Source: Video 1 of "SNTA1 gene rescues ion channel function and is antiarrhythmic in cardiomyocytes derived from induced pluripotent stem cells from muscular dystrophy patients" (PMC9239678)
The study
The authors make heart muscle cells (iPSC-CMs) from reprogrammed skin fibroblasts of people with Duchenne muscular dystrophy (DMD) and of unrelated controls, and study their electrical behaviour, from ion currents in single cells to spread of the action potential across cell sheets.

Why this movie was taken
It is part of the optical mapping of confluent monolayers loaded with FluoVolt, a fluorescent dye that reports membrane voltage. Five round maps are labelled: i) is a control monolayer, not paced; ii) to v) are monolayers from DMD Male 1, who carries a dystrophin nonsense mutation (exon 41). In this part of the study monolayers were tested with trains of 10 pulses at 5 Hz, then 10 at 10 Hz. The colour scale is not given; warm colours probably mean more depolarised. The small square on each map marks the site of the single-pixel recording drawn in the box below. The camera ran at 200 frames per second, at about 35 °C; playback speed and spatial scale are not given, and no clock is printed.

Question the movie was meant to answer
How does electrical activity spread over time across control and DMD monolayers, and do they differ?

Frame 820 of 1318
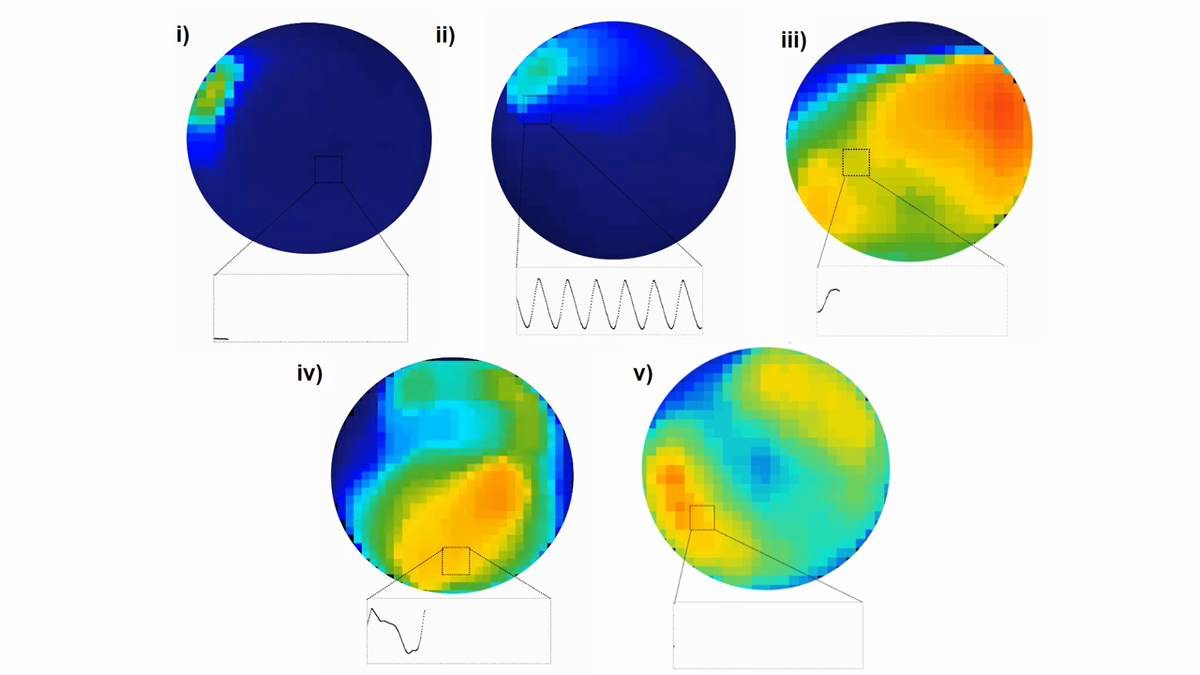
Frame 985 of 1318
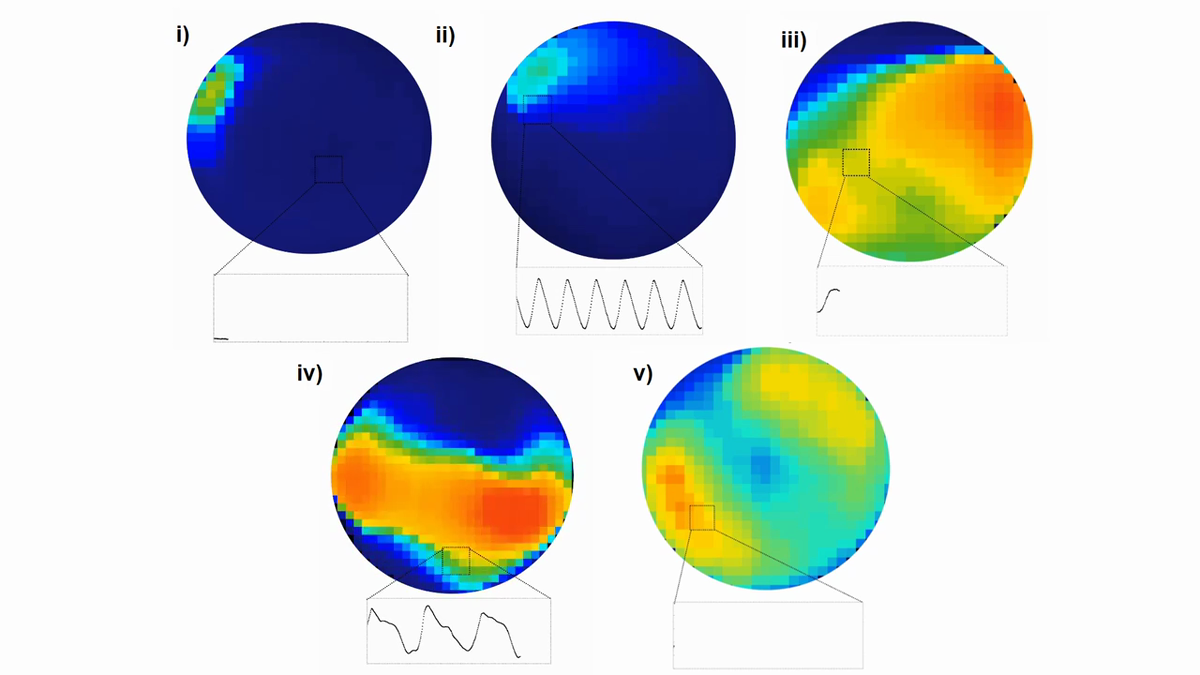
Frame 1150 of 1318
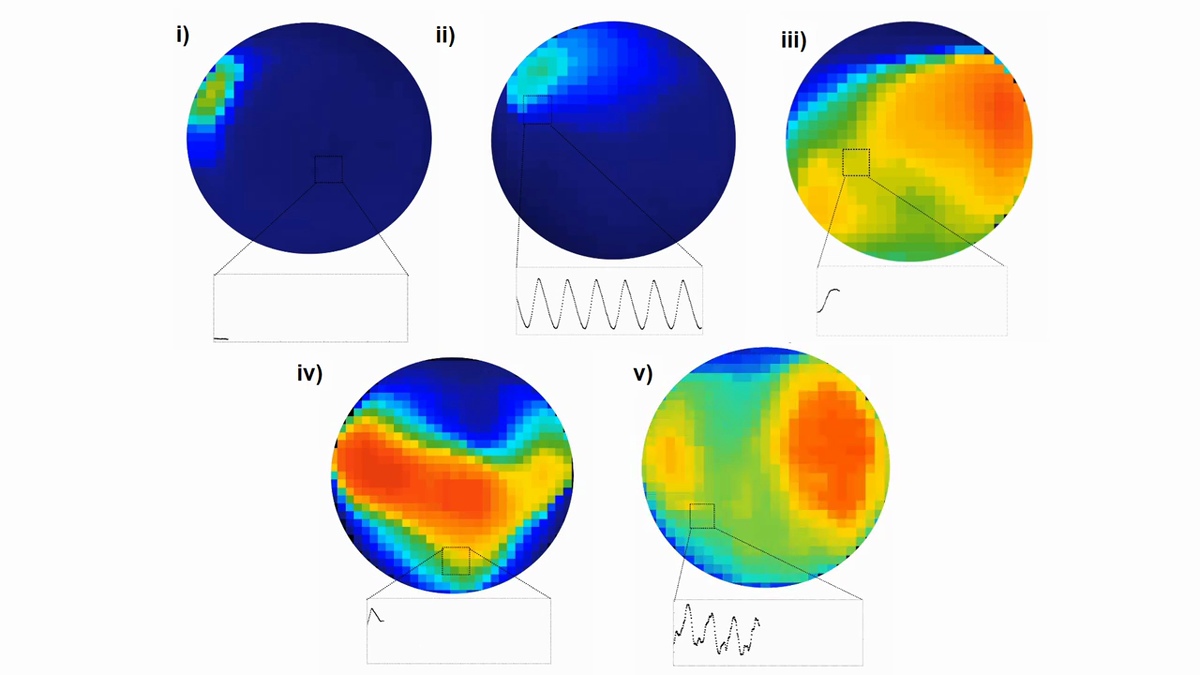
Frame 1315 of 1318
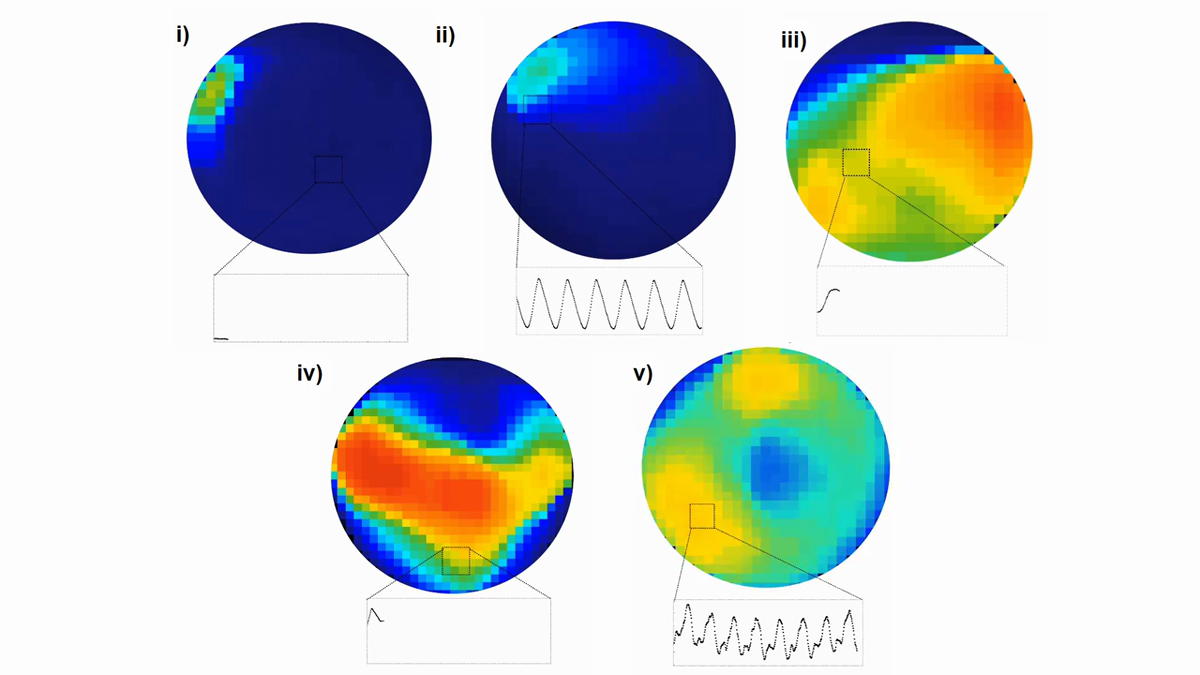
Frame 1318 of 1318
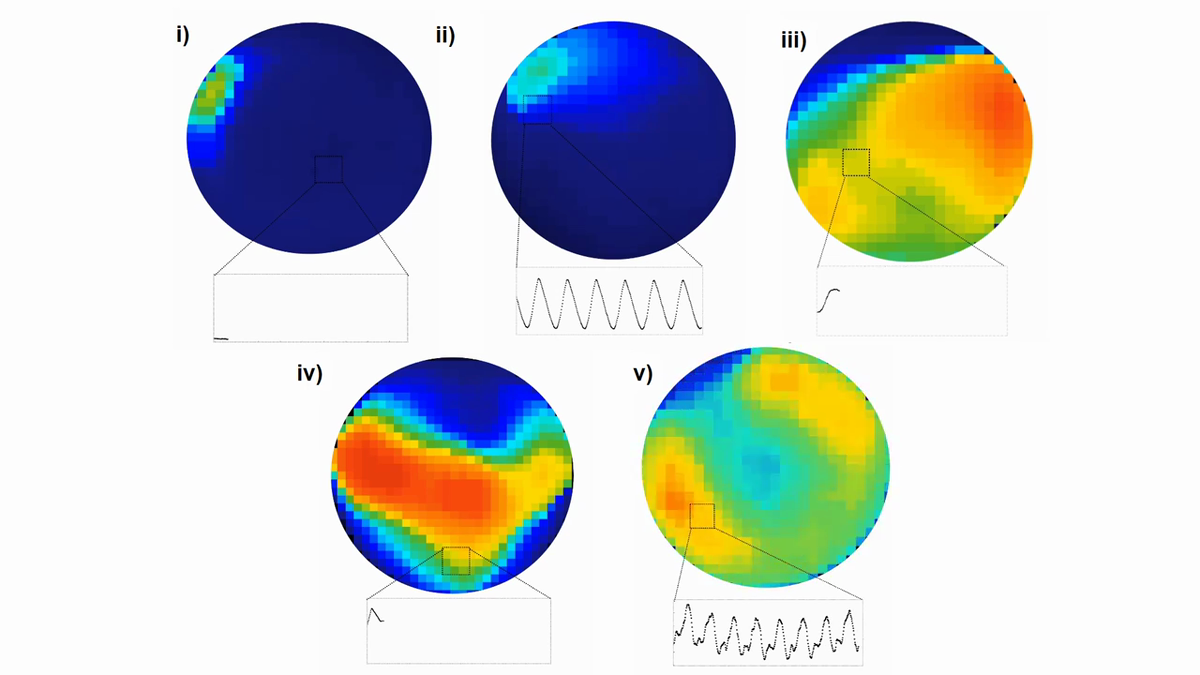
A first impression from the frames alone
Two fronts turn the same way around two stable pivots. Seen: two fronts on roughly opposite sides travel clockwise, and the same maps recur about every 28 frames (1092, 1150 and 1205; 1054 and 1167). Established: a wave broken once inside a sheet gives a pair of pivots with opposite rotation. Two same-handed pivots therefore suggest that the opposite partners were lost at the edge, or that two waves started separately. Inference: local defects in coupling or excitability may anchor them, since they barely move.

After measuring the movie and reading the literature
One clean rotor and one block-line end
In one sheet of heart cells from a patient with Duchenne dystrophy, waves turn the same way around two points, but only one is a clean rotor; the other is probably just the inner end of a line that the wave does not clearly cross.

The movement that the first reader saw is real. In sheet v, two waves go clockwise on opposite sides and the pattern returns every 28.7 frames. Taken one cycle at a time, phase analysis finds two clockwise pivots in 9 of 9 cycles. Frame by frame it is less tidy: 10 of 81 frames show only one. The pair occurs in 1 of 4 DMD sheets and not in the one control, so nothing can be said about DMD in general.

The pivots are not equal. The upper one stays within about a block in 9 of 9 cycles, and phase is spread right round it. That is an ordinary rotor. The left one lies at the inner end of a line where the signal falls to about a third, and it slid along that line in 2 of 9 cycles. Leaving the line out, the wave covers only about 60% of a cycle round this pivot.

For a second complete rotor, the wave would have to cross the line. I tested this against stretches where the wave plainly travels. There the signal keeps its size and swings through its phases; on the line it collapses and looks like a mixture of the two sides. The lower left also starts at its outer rim rather than beside the line in 9 of 9 cycles, though by less than the time resolution in most. Both results speak against crossing. They are not decisive: a full-waveform version did not discriminate, a toy model did not reproduce the left pivot, and the authors filtered their videos in space.

The first reader asked where the opposite partner went. One is present near the lower end of the line in 6 of 9 cycles, and winding drops from two turns to one in the outermost rings. This fits a pair belonging to the ends of a block line, as seen on rabbit hearts; such ends can be miscounted as rotors.

What makes the line, what drives the rim, and whether anything anchors the top pivot are untested. Whole-culture Cx43 is unchanged, which does not test local gaps. Warm colour marks rest in the control sheet, and polarity in v could not be settled; direction of turning does not depend on it.

Figure 8e iv already draws both clockwise arrows, and the legends say more than one rotor. What remains is a caution that, in this sheet, the second rotor is not shown to be complete.

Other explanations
1. Slow active crossing of the line closes a true second clockwise loop (about 20%). For: ordered delays round the left pivot, authors' reading of several rotors. Against: blend-like signal beside a positive control, and rim earlier than the line in 9 of 9 cycles.
2. The rim entry is an automatic focus rather than a wave arriving along or outside the visible edge (about 25%; a sub-case of the best explanation). For: earliest lower-left site. Against: same period as the rest; in the long cycle near the end, rim and right side both shift late, so it is not independent. A playback irregularity could also do this.
3. Two fixed foci out of phase over the whole sheet, with no rotor (under 5%). Against: spread-out phase around the top pivot.
4. Display artefact makes the whole pattern (about 5%). Against: monotone colour changes leave the pivots in place. For caution: in control i the colour is inverted against the trace (correlation -0.69 to -0.83) and the animated trace in v drifts against its map, so colour polarity in v is not established.
5. Two-armed spiral on one core (under 5%). Against: winding is zero at radius 3-5 round the centre; the cores are separate.

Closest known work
PMC9239678 (opened), the source: same sheet, two clockwise arrows, 'more' rotors. Left over: the two pivots are unequal.
PMC8494009 (opened, passages), nearest for the mechanism: in optical mapping of rabbit hearts (n = 6) nearly all singularities lie on phase-defect lines, and they jump along them. Same: our left pivot lies on and slides along such a line. Differs: intact rabbit hearts.
PMC13705599 (opened, passages): ordinary phase mapping gives false singularities at conduction block. Same: warns against counting our left/bottom pair as rotors. Differs: simulations, rat VF, a clinical atrial map.
PMC12575307 (opened, passages): opposite reentry pairs, complete or near-complete, once boundaries are counted. Differs: simulated scar VT.
PMC4452796 (opened, passages): only cites Bursac 2004 (multiarm spirals) and Bursac and Tung 2006 (multi-wave reentry after rapid pacing). I know these by title; the 2004 paper could not be opened.
New: only a description of one human DMD iPSC-CM sheet as a case of a known structure.

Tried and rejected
- My own first reading, a second loop closed by slow crossing (put at about 50%), was lowered to 20% after the chord test with positive control and the per-cycle rim timing.
- Full-waveform blending test: not discriminating.
- Single rotor over the whole sheet: residual 0.51 rad upper/right, 2.33 rad lower left.
- Toy cut-rotor models did not give the left pivot; the cut was drawn through the whole sheet, so a weak test that did not support the block-line account.
- One central two-armed core: rejected.
- Colour polarity in v from the drawn trace: failed (correlation at most 0.20; trace tip slows).
- Period doubling: no clear half-frequency peak.
- Literature: ten searches, no paper describing the same case; one guessed id was irrelevant.

